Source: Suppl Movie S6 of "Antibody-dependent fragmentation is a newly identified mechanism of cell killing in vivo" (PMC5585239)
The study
The authors inject antibodies into living, anaesthetised mice and film the exposed liver by spinning-disk confocal microscopy, to learn how antibodies act on invariant natural killer T (iNKT) cells in the liver sinusoids and what part Kupffer cells (resident liver macrophages) play.

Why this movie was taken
It belongs to experiments on whether iNKT cell movement matters for their encounters with Kupffer cells. The mouse is a CXCR6-GFP knock-in given anti-TCRβ antibody (200 µg in the methods) into the jugular vein; imaging began immediately afterwards. Bright green: GFP+ cells, taken as iNKT cells (the paper says at least 60-80% of liver GFP+ cells are). Dull green: hepatocytes. Blue: anti-PECAM-1, sinusoid vessels. Magenta (pale pink to white here): anti-F4/80, Kupffer cells. Single panel, no clock. The legend states 4 frames per min for 30 min, but the file has 94 frames, so the exact span is unsure. The whole field shifts between first and last frames. Scale bar 25 µm.

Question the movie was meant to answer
How do iNKT cells move, and what happens where they meet Kupffer cells, after anti-TCRβ injection?

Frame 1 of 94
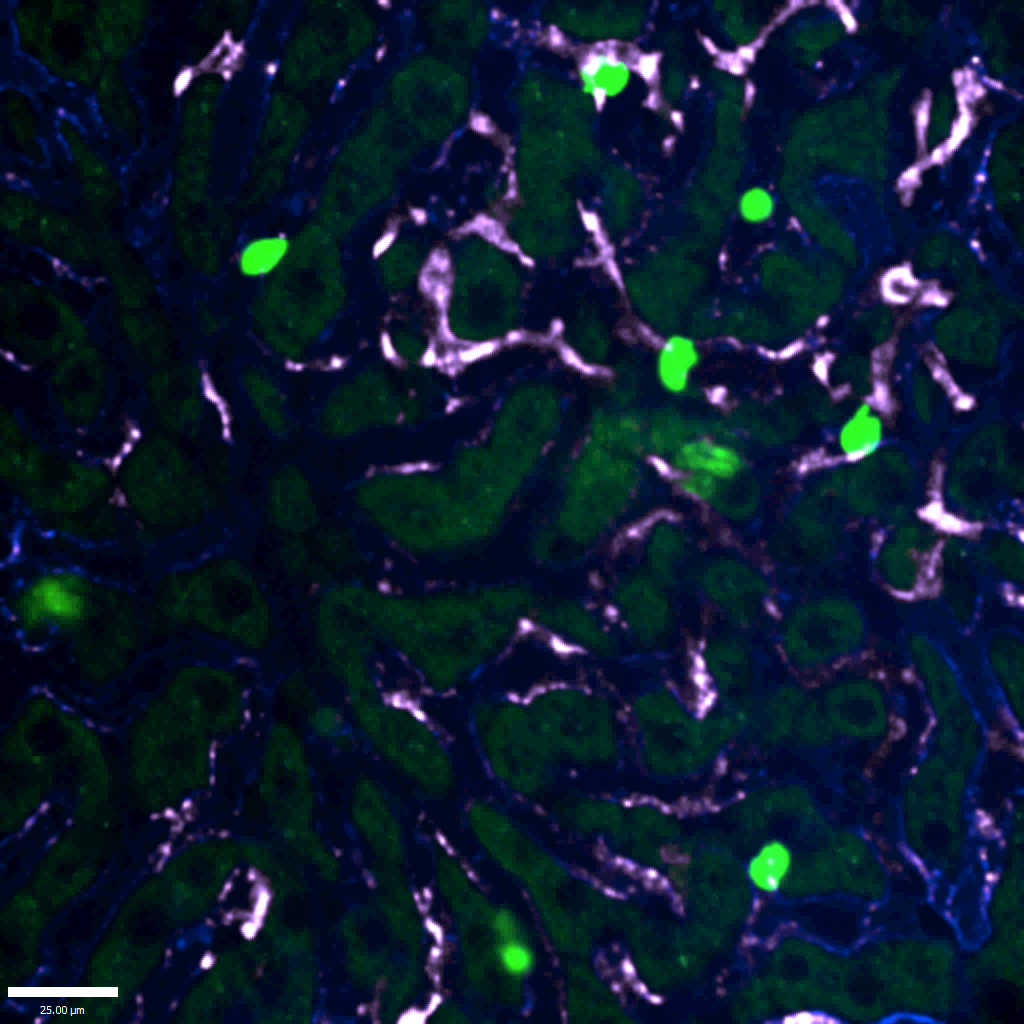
The liver sinusoids are narrow blood channels between plates of hepatocytes, and here they run toward a common zone that is probably a central venule. PECAM-1 marks their endothelium, while F4/80 shows Kupffer cells stretching branched bodies and processes along the channels, placed to sample passing blood. Within this network live CXCR6-GFP lymphocytes, mostly iNKT cells. In untreated liver, these cells are known to crawl along sinusoid walls, with or against flow, which repeatedly brings them up against Kupffer cells.

Anti-TCRβ should bind the T cell receptor on these lymphocytes. That could deliver a stop signal by crosslinking the receptor, and the antibody's Fc end could also let Fc-receptor-bearing Kupffer cells hold the coated cells. The movie probes whether crawling persists and whether contacts become lasting.

At this start, seven bright GFP+ cells are scattered singly, with a couple of dimmer ones probably out of focus. Several already abut or overlap F4/80+ processes, including one wedged between Kupffer cell branches with a small protrusion. Another, away from any large Kupffer cell, is elongated as a crawling cell might be, while one is nearly spherical. A single frame cannot distinguish passing contact from capture, or crawling from arrest.

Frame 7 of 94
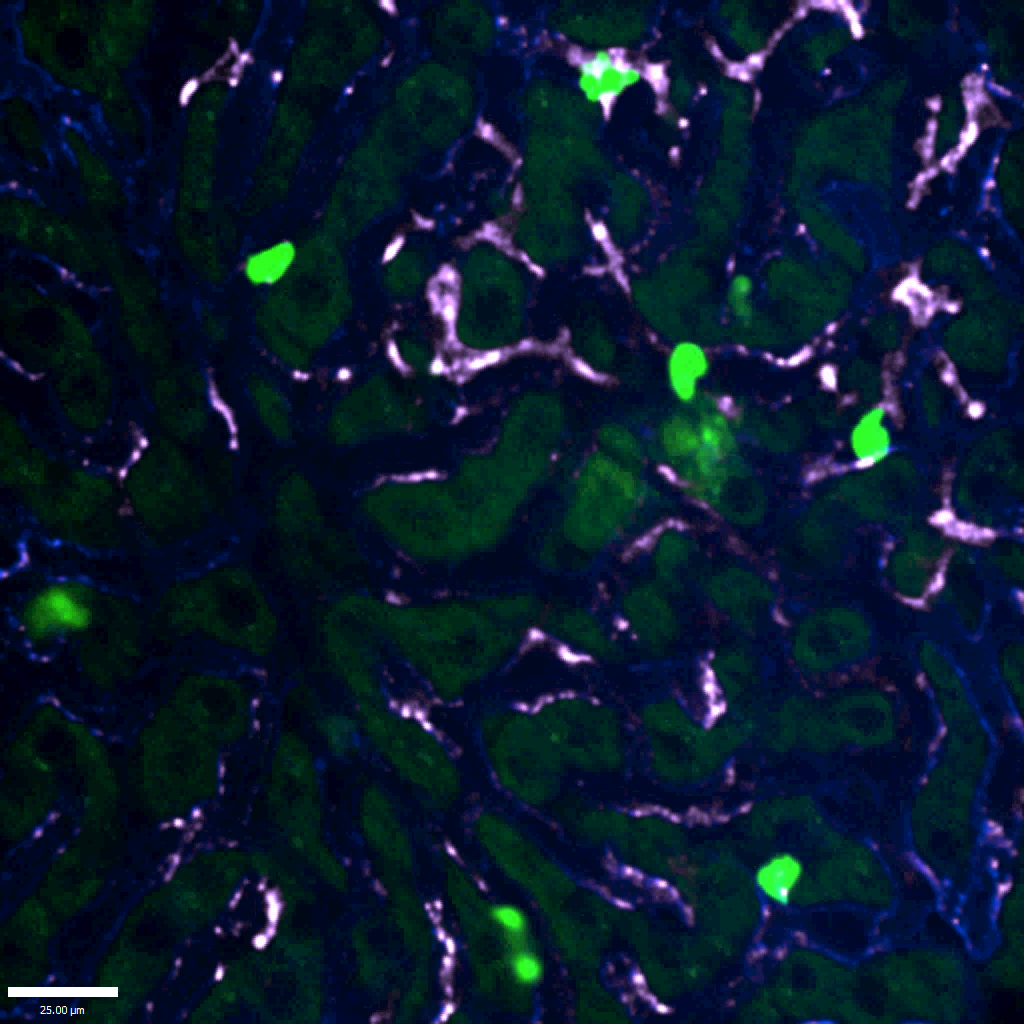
Most of the GFP+ lymphocytes hold their places over roughly a minute and a half, including those against Kupffer cells. Once the slight drift of the whole field is discounted, they only reshape their edges, the upper Kupffer-bound cell shifting about 2 µm and the others less than 1 µm. The elongated cell away from any large Kupffer cell also stays put, so its shape was not a sign of active crawling. This fits early arrest by anti-TCRβ, but such a short interval cannot show that the antibody caused it, and cells without obvious Kupffer contact are still too.

Two cells are exceptions. A dim, mottled GFP+ cell, probably out of focus beneath hepatocytes, creeps about 4 µm toward the central lymphocyte, as a slow crawler would. The nearly spherical cell apparently travels almost 20 µm along its sinusoid between two consecutive frames, then halts, dimmer and later narrower. That is faster than typical iNKT crawling, so blood flow probably carried a loosely attached cell until it lodged, partly out of focus; replacement by another cell is possible.

Near the lower edge, a GFP+ cell gains a second bright lobe, either by stretching along the sinusoid or because a neighbour has entered the focal plane.

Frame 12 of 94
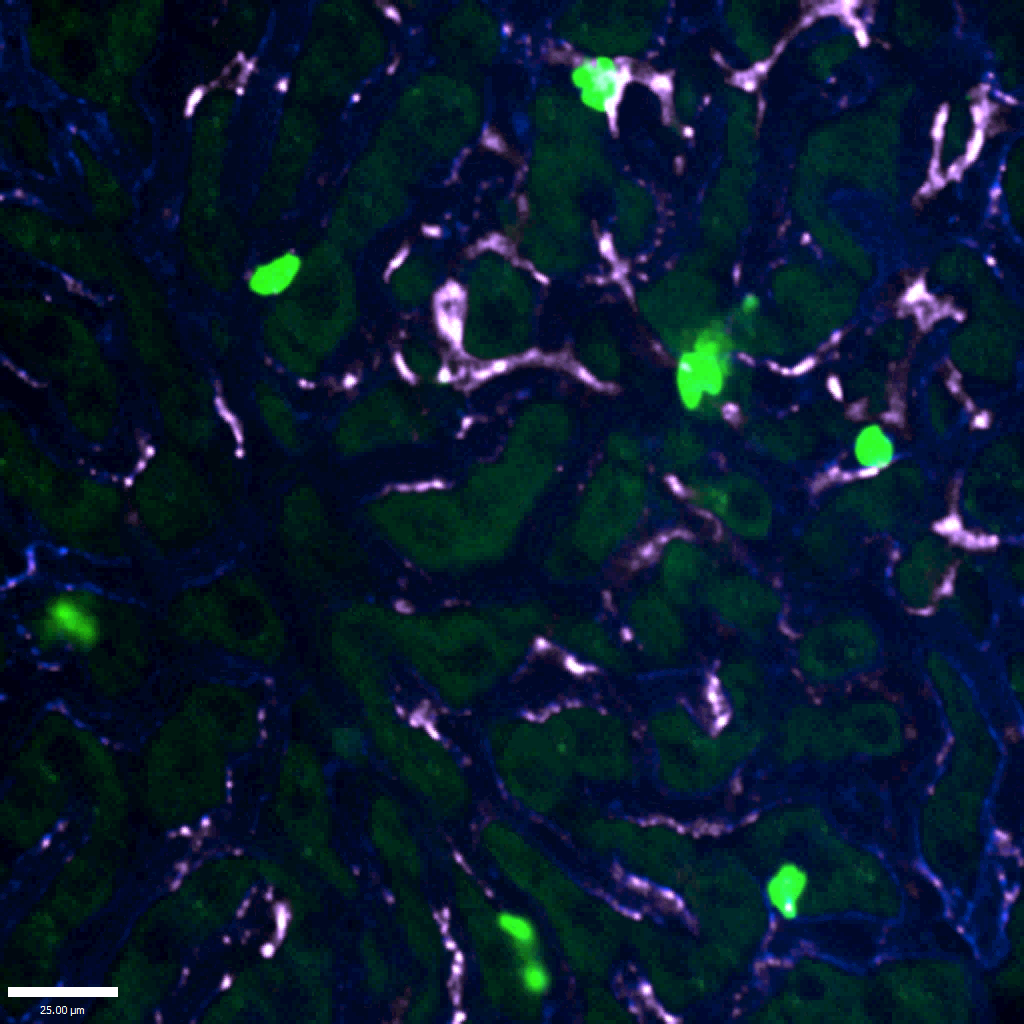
At least one GFP+ cell still seems to be migrating while most others remain arrested. A blurred cell, probably just outside the focal plane, advances steadily past a Kupffer cell fragment and the bright central lymphocyte, emerging on its far side. It covers roughly 20-25 µm in about 75 seconds if the legend's rate holds, a speed that fits active crawling known for liver iNKT cells better than free transport in blood. Arrest is therefore incomplete; this cell may have bound too little antibody, or may not be an iNKT cell.

The lymphocyte resting on a Kupffer cell process farther from the central zone withdraws its protrusion and rounds up without leaving the contact, as expected if it is losing polarity, perhaps through TCR signalling. Another, on the branched Kupffer cell near the upper edge, slides a few micrometres but stays attached. The central lymphocyte broadens and becomes notched, although overlap with the passing cell could contribute.

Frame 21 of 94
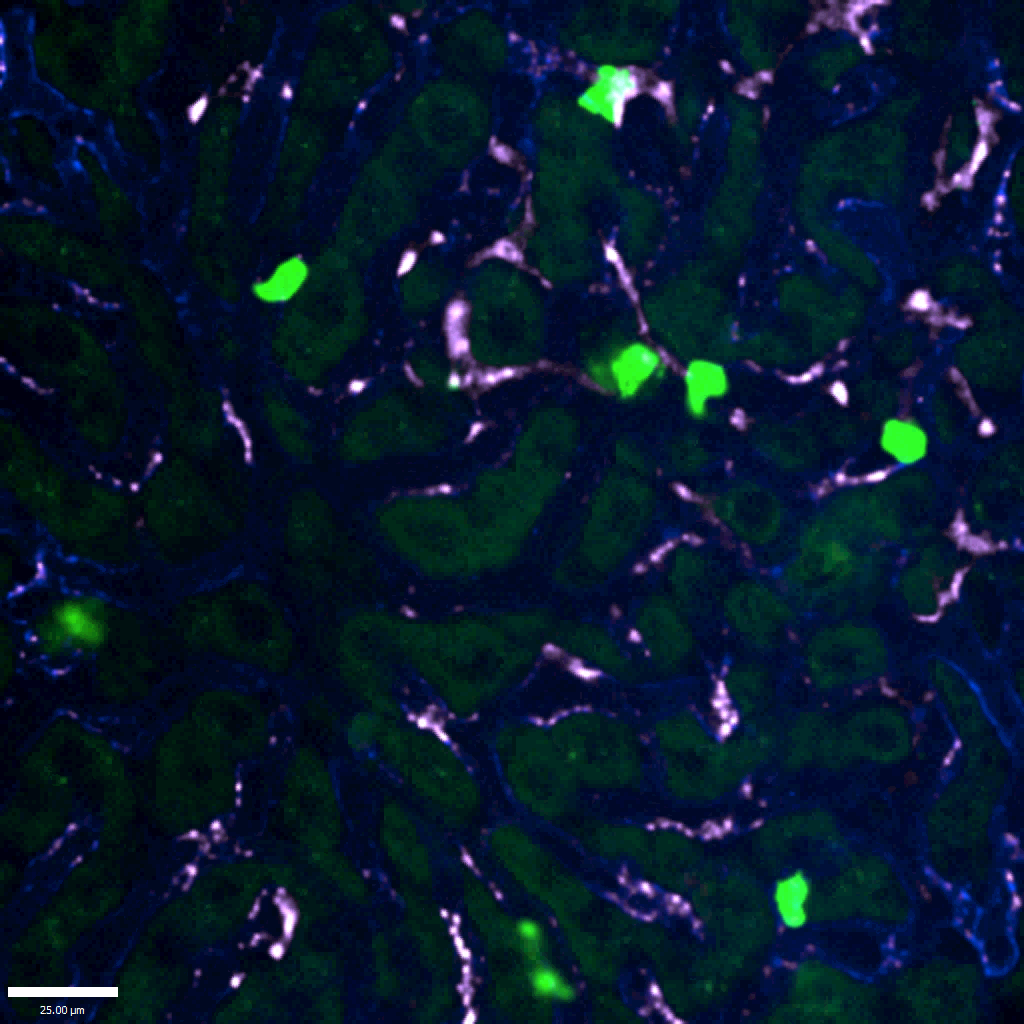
Crawling persists beside arrest. The migrating GFP+ cell, which had reached the far side of the central lymphocyte as a blur, sharpens there, presses against that lymphocyte, slides around its flank, separates and comes into focus between two F4/80+ processes. It covers roughly 20 µm in a little over two minutes at the legend's rate, a pace that suits active crawling better than flow. Its signal is continuous as it rounds the central lymphocyte, so this is almost certainly the blurred cell noted before, rising into the focal plane as it goes. Its new Kupffer cell contact is too recent to call capture.

The central lymphocyte stays behind with a short protrusion, so its irregular outline is its own rather than overlap. It is anchored yet still remodelling its cortex.

The lymphocyte that had rounded up flattens again and moves about 6 µm to the tip of its Kupffer cell process, beside another F4/80+ branch. Its rounding was therefore not a lasting loss of polarity, and contact has not fully immobilised it. The upper Kupffer-bound cell and the elongated cell change shape but remain in place.

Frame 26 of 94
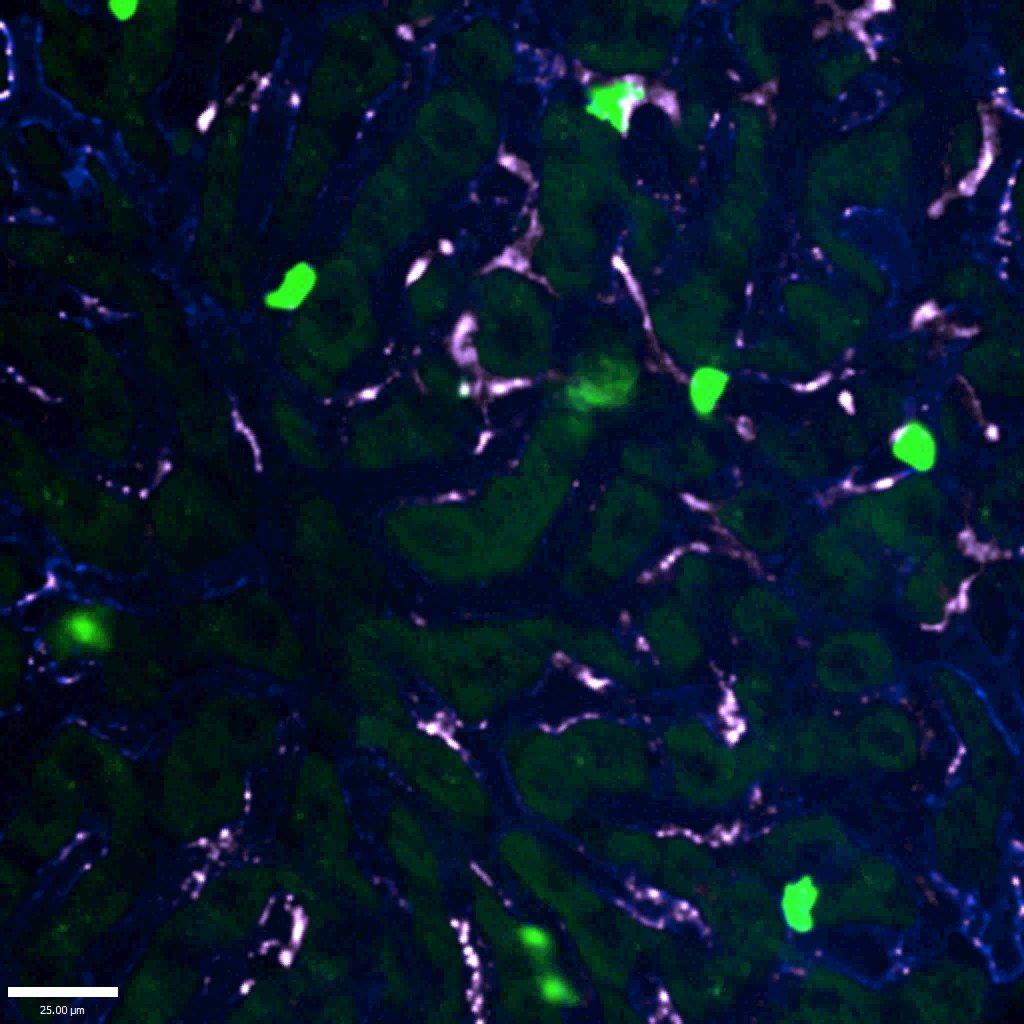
The migrating GFP+ lymphocyte keeps moving: it leaves the gap beside the central lymphocyte and slides about 10 µm along the tip of the neighbouring Kupffer cell process. It has exchanged one Kupffer cell contact for another, so meeting F4/80+ processes has not stopped it. Over about 75 seconds at the legend's rate it dims and blurs steadily, covering more ground as it does. Nearby lymphocytes and F4/80+ processes stay sharp, so this cell is probably crawling to another depth of the sinusoid network rather than the whole tissue losing focus. Death with leakage of GFP is a less likely alternative.

The central lymphocyte remains against its F4/80+ process but withdraws its protrusion and becomes a compact oval, showing that it can remodel its cortex without moving off. The elongated cell and the other Kupffer-bound cells also hold position, shifting about 1 µm or less once tissue drift is discounted. Similar contacts thus have different outcomes, perhaps reflecting unequal antibody binding or adhesion. Another GFP+ cell appears at the upper edge, though drift could account for much of its entry.

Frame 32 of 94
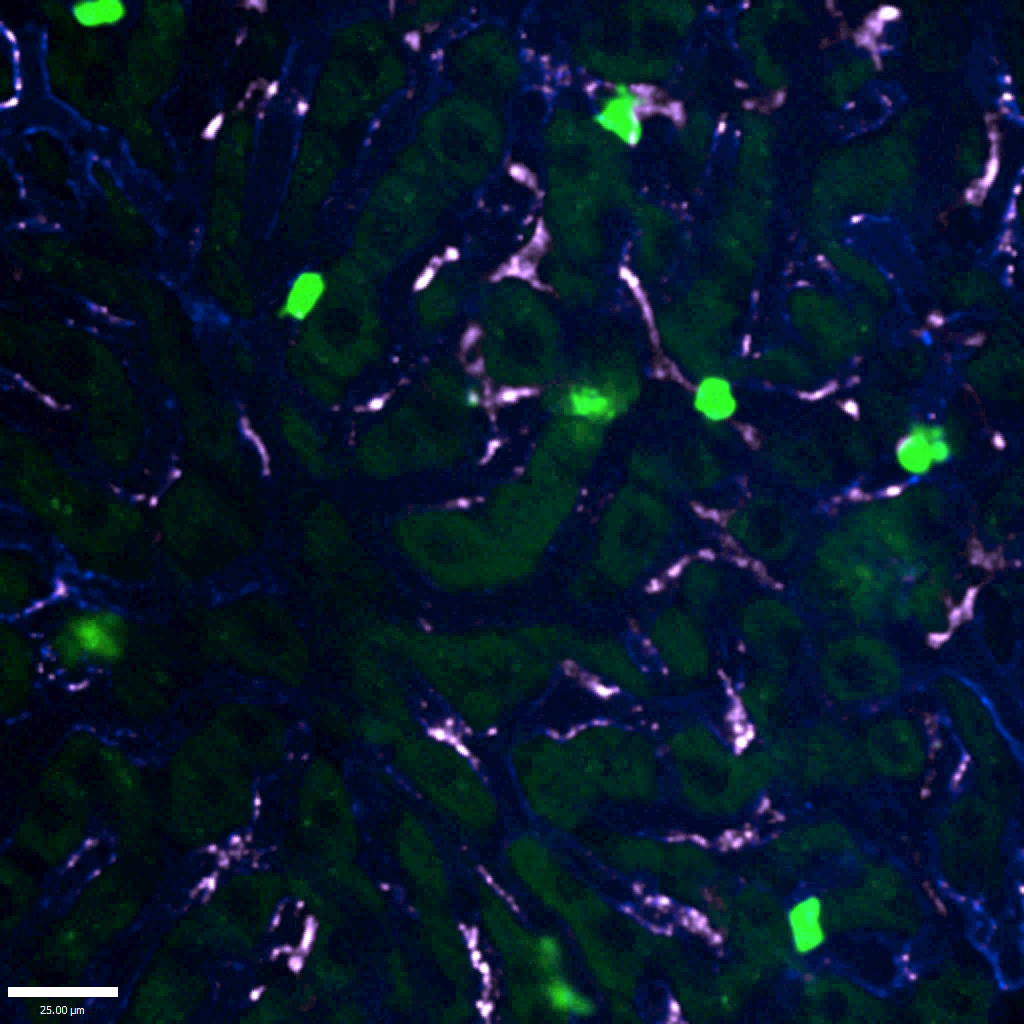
Arrested and motile GFP+ lymphocytes still coexist. The migrating cell slides about 4 µm further along the tip of the neighbouring Kupffer cell process within one frame, then pauses there for more than a minute at the legend's rate, moving less than 1 µm between frames while its signal brightens and becomes more compact. It is probably returning toward the focal plane, and the recovered GFP argues against death with leakage. Crawling in this cell is therefore stop-and-go, with a stop on a Kupffer cell process.

The lymphocyte farthest from the central zone, beside an F4/80+ patch, changes from a smooth, rounded cell to one with several lobes on its far side. It stays attached while its cortex protrudes, perhaps by blebbing or a failed attempt to crawl, though a second cell overlapping it is possible. The central lymphocyte instead rounds up further in place.

At the upper edge, the newcomer elongates and moves roughly 7 µm against the drift, so it is probably crawling. Arrest thus remains incomplete even away from obvious Kupffer contact.

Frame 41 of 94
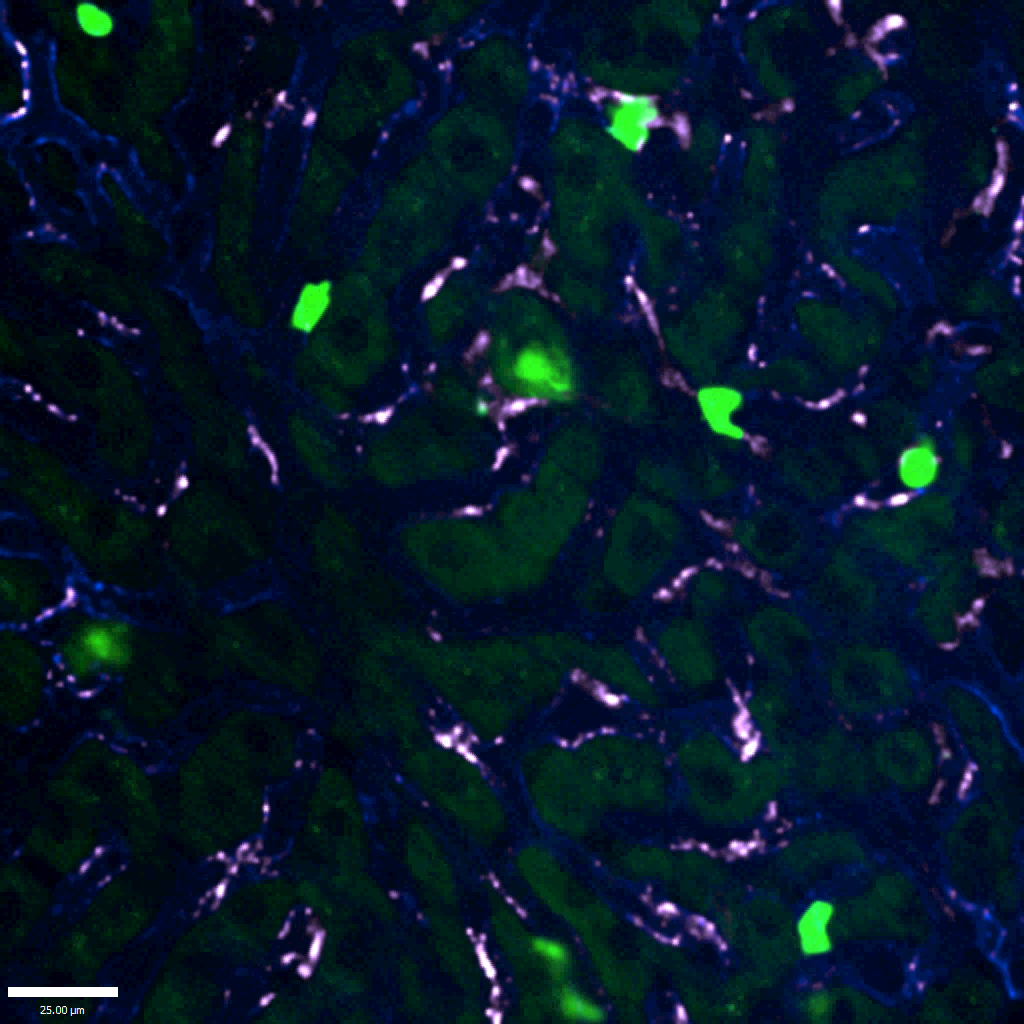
The motile lymphocyte keeps crawling between Kupffer cell branches while its neighbours only change shape. It stretches along the F4/80+ process, then advances into the crook of the branches and pauses there for about half a minute, still blurred, before edging on. Allowing for drift, it covers about 16 µm in just over two minutes at the legend's rate. The start-stop pace and the elongation before the advance suggest active crawling along the sinusoid wall rather than transport by flow.

The central lymphocyte stays anchored but changes from rounded to notched, extending a protrusion toward an F4/80+ fragment. Its cortex therefore cycles between compact and protrusive shapes, probably through local actin remodelling without productive traction. The lymphocyte farthest from the central zone gradually loses its lobes and becomes round, favouring transient protrusions or blebs over an overlapping second cell.

The upper-edge newcomer also rounds up and moves only slightly. Near the lower edge, the two GFP+ lobes stay 12-14 µm apart with a faint GFP bridge between them, so one cell stretched along the sinusoid remains as likely as two neighbours.

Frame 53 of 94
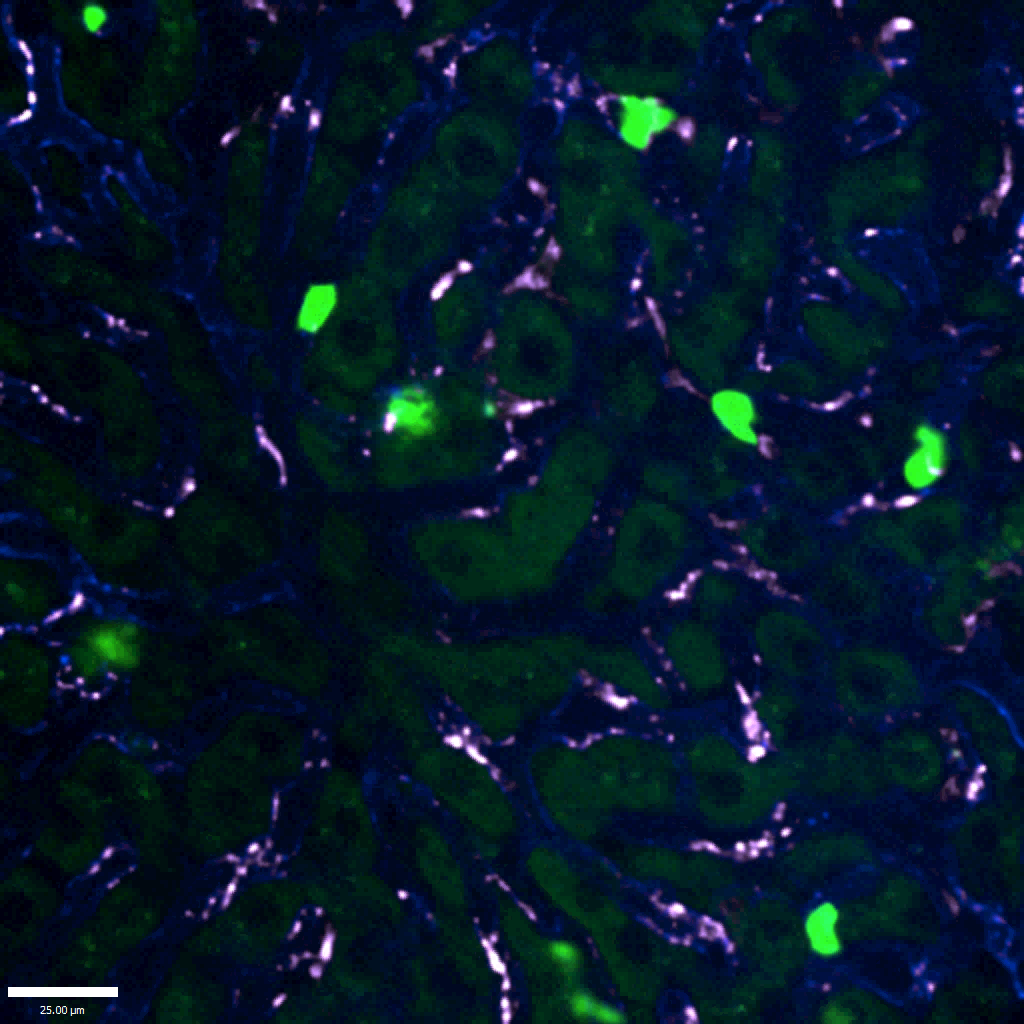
The motile GFP+ lymphocyte breaks away from the crook of the Kupffer cell branches, so that pause was another transient contact and not capture. It crosses to an F4/80+ patch and becomes narrow and two-lobed between neighbouring hepatocytes, as if squeezing along a tight sinusoid. It then rounds up and reaches a further F4/80+ fragment. Its path of roughly 40 µm in about three minutes at the legend's rate, with slower progress during the narrowing, fits active crawling. A hepatocyte is now clear where the blurred cell lay, so the lymphocyte had probably been in a sinusoid above or below it.

The other lymphocytes remain protrusive with little net movement. The central one stretches to about 17 µm between its Kupffer cell process and its F4/80+ fragment, then pulls in its rear by about 4 µm while its front keeps touching the fragment. Grip thus seems to shift from rear to front, a first hint of productive movement. The lymphocyte farthest from the central zone stretches again, extending a lobe away from its Kupffer cell process while its base holds its place. The upper one spreads along its Kupffer cell. They probably retain actin activity but gain little traction, although the movie cannot show whether Fc receptors hold them.

